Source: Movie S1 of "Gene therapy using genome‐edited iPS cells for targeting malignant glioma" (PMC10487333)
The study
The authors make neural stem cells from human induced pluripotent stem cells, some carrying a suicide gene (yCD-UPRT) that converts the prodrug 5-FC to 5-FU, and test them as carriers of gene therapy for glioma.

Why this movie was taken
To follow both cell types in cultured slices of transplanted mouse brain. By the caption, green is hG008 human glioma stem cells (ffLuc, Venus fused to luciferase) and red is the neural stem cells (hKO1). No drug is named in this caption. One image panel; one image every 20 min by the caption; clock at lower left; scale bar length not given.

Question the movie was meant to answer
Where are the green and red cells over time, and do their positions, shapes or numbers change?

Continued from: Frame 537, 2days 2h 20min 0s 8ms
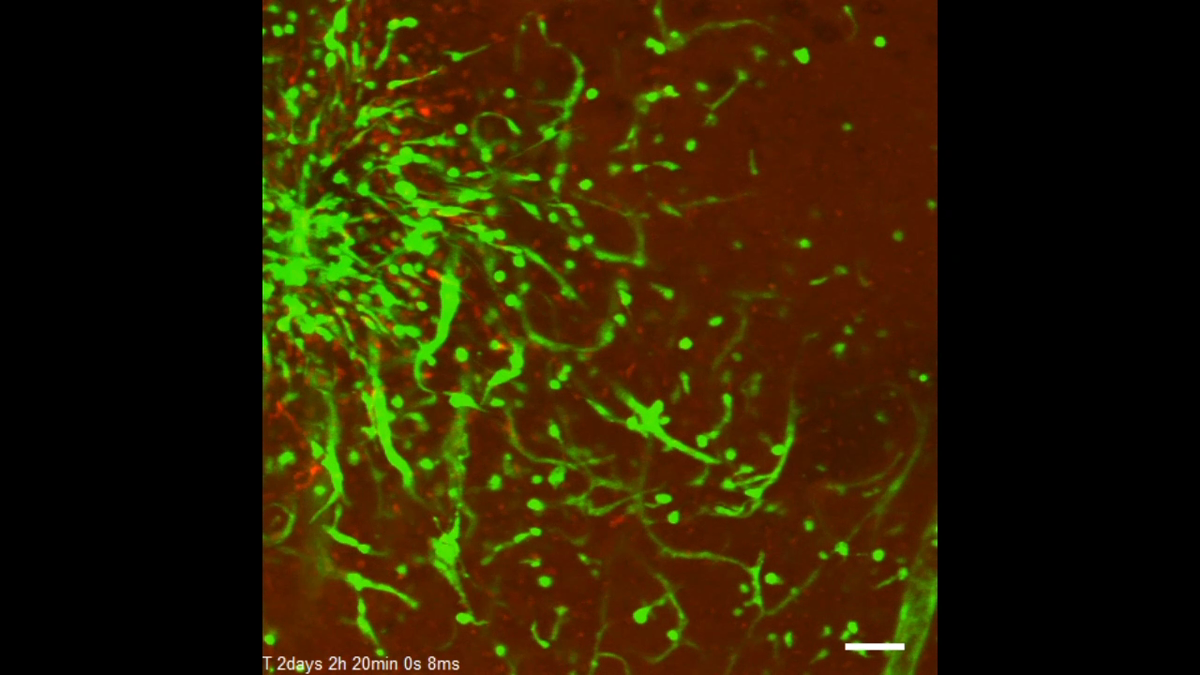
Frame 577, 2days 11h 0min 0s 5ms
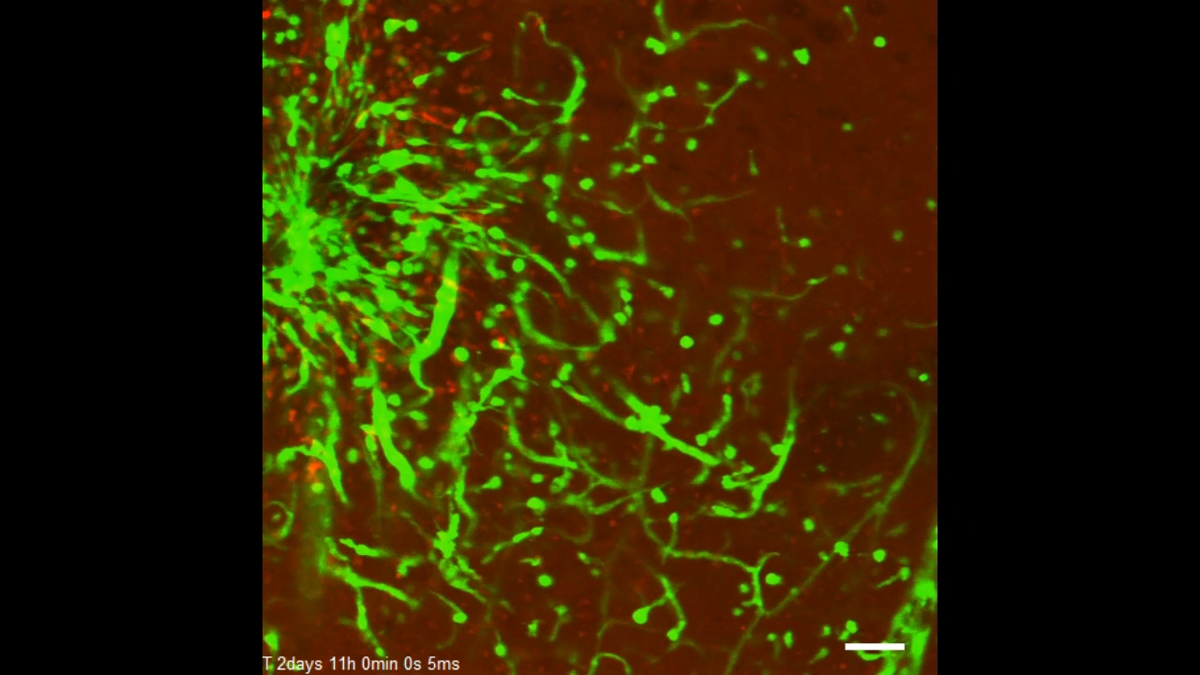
The glioma cells are joining up along shared tracks. At the margin, a tapered strand extends outward until it meets the head of the broad tube between about 2 days 6 h 40 min and 11 h, and the compact mass at the tube's other end loosens into a string along it. At the far edge, the wide tube changes from smooth Venus signal to cell-like clumps around dark gaps, beginning at about 7 h, and a dense Venus mass forms in it by 11 h. Glioma cells coating a large vessel would explain this, though a focus shift might contribute.

The thick streak's bulk now fills its curved process as far as the bend while the tip barely advances, so the soma is probably following where the process probed. On the core's nearby flank, more cells are outward-pointing spindles.

An hKO1-positive body beside this streak overlaps it by about 5 h and stays there, through contact or stacking. The branched hKO1 strands outside the core shorten into large, bright, compact bodies, as if the neural stem cells were drawing their processes in. Another hKO1-positive cell just outside the core rounds up at about 2 days 9 h 30 min and is two-lobed in the next image, probably dividing. Far out, the roaming hKO1-positive body wanders among glioma tracks, changing direction and stretching as it goes, so movement there looks like searching rather than a straight approach.

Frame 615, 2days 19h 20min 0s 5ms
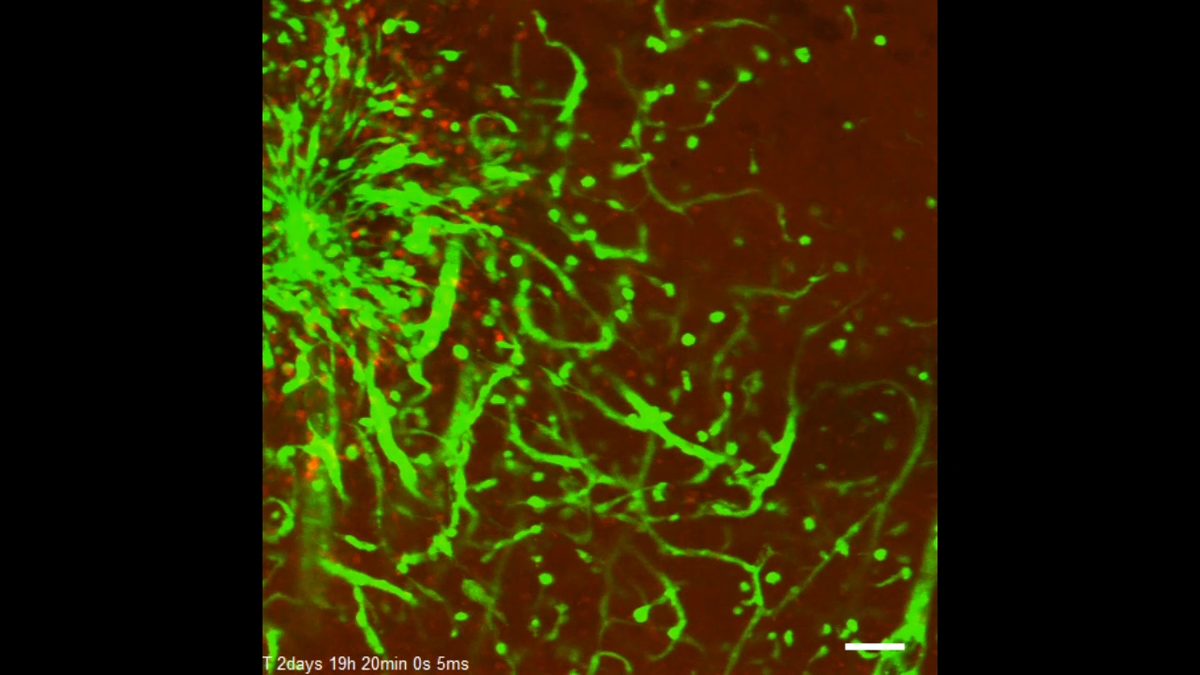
The glioma cells are aligning into a radial array around the core while distant cells become linked along tracks. Tangled Venus strands near the dense centre give way to straight, thin processes joining it to outward-pointing spindles, clearest after about 2 days 15 h. Outer spindles barely advance, so cells are probably lengthening under tension and guidance more than travelling, though a changing focal plane could also expose these processes.

Farther out, Venus segments join into longer curves, and one strand gains a faint outward extension. The loose string at the broad tube's outer end tightens into a hooked arm by about 15 h, suggesting cells redistribute along a probable vessel. In the far-edge tube the front of a dense Venus mass advances by about half a scale bar between about 2 days 12 h and 18 h, filling the gaps among the clumps. That steady, directed filling favours glioma cells moving as a group along a large vessel over a change of focus.

At the upper core margin, an hKO1-positive strand shortens into compact signal and fades; rounding or loss of focus could explain this. The overlap on the thick streak also weakens late, making stacking likelier. Many compact hKO1 bodies now lie among the outward-pointing spindles and just beyond them, with fewer, dimmer ones far out, so the neural stem cells occupy much of the glioma margin without a directed stream toward the distant cells.

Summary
Glioma stem cells in this brain slice appear to invade by sending out a process, following shared tracks and intermittently pulling the soma after it. Many had probably dispersed before imaging: at 20 min, Venus-positive cells already lie far from the dense core. By 1 day 13 h 40 min, core cells had become spindles and distant cells had extended processes, mostly without net travel. Some of the rise in visible cells is probably better focus or brighter Venus. Neural stem cells meanwhile moved within the core by process-led steps, and one probably divided at about 1 day 0 h.

A second recording then begins with a shifted, rotated view after a gap that was probably only a few hours. By its 13 h, some margin glioma cells had moved outward by about one scale bar or more, while the surrounding tissue drew slightly inward. From about 1 day 2 h, strands met, separated and refilled, forming a branching layout by 2 days 2 h that suggests vessels. By 2 days 19 h, the core was a radial array, while many distant rounded cells had hardly moved. The hKO1-positive neural stem cells did not stay confined to the core: one soma crossed its margin between about 9 and 20 h, compact hKO1 spots multiplied in the surrounding parenchyma, and a few hKO1-positive bodies roamed among distant glioma cells.

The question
The movie answers this partly. For glioma cells, position and shape are fairly clear: a dense core plus scattered cells (20 min), spindles and forked processes (1 day 13 h 40 min), limited soma movement (second-recording 13 h), then linked strands and a radial core (2 days 2 h and 2 days 19 h). The hKO1 signal starts inside the core and ends spread through its margin and beyond. Some of that is real migration, because individual bodies can be followed, but most newly visible spots cannot be traced and may have come into focus. The moving bodies turn and wander, so migration is shown, whereas homing toward distant glioma is not. The companion movie labels this slice 5-FC-free, so this is behaviour without prodrug. Numbers are unresolved: Venus-positive structures and hKO1 spots both increase, yet focus, brightness, the shifted view and overlapping cells prevent reliable counting. Division contributes something: a glioma cell splits clearly at about 2 days 0-1 h, and hKO1-positive bodies probably do so at about 1 day 0 h of the first recording and 2 days 10 h of the second.

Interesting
1. Glioma cells fill branching tracks, and in the broad tube at the far edge a dense Venus mass advances about half a scale bar late in the movie. They may be coating surviving vessels; hG008 cells have been found around large vessels and along axon bundles [PMC6503361]. Moderately sure, because focus changes can mimic filling elsewhere. Test by labelling endothelium, laminin and neurofilament, with z-stacks over time.

2. Several rounded, distant Venus-positive bodies keep almost the same place from second-recording 13 h to 2 days 19 h while nearby strands reorganise. They could be resting glioma cells, dying cells or microglia holding Venus-positive debris. The immobility is quite certain, the identity is not. Test with Ki-67, cleaved caspase-3, human nuclear antigen and Iba1.

3. A few hKO1-positive bodies travel far outside the core, one by more than a scale bar in about 4 h, with frequent turns. They could be neural stem cells searching the tissue, or host phagocytes carrying hKO1 debris. The movement is fairly certain, the identity less so. Test with human nuclear antigen and Iba1 after imaging, and compare turning and direction in slices without glioma to see whether the tumour guides them.

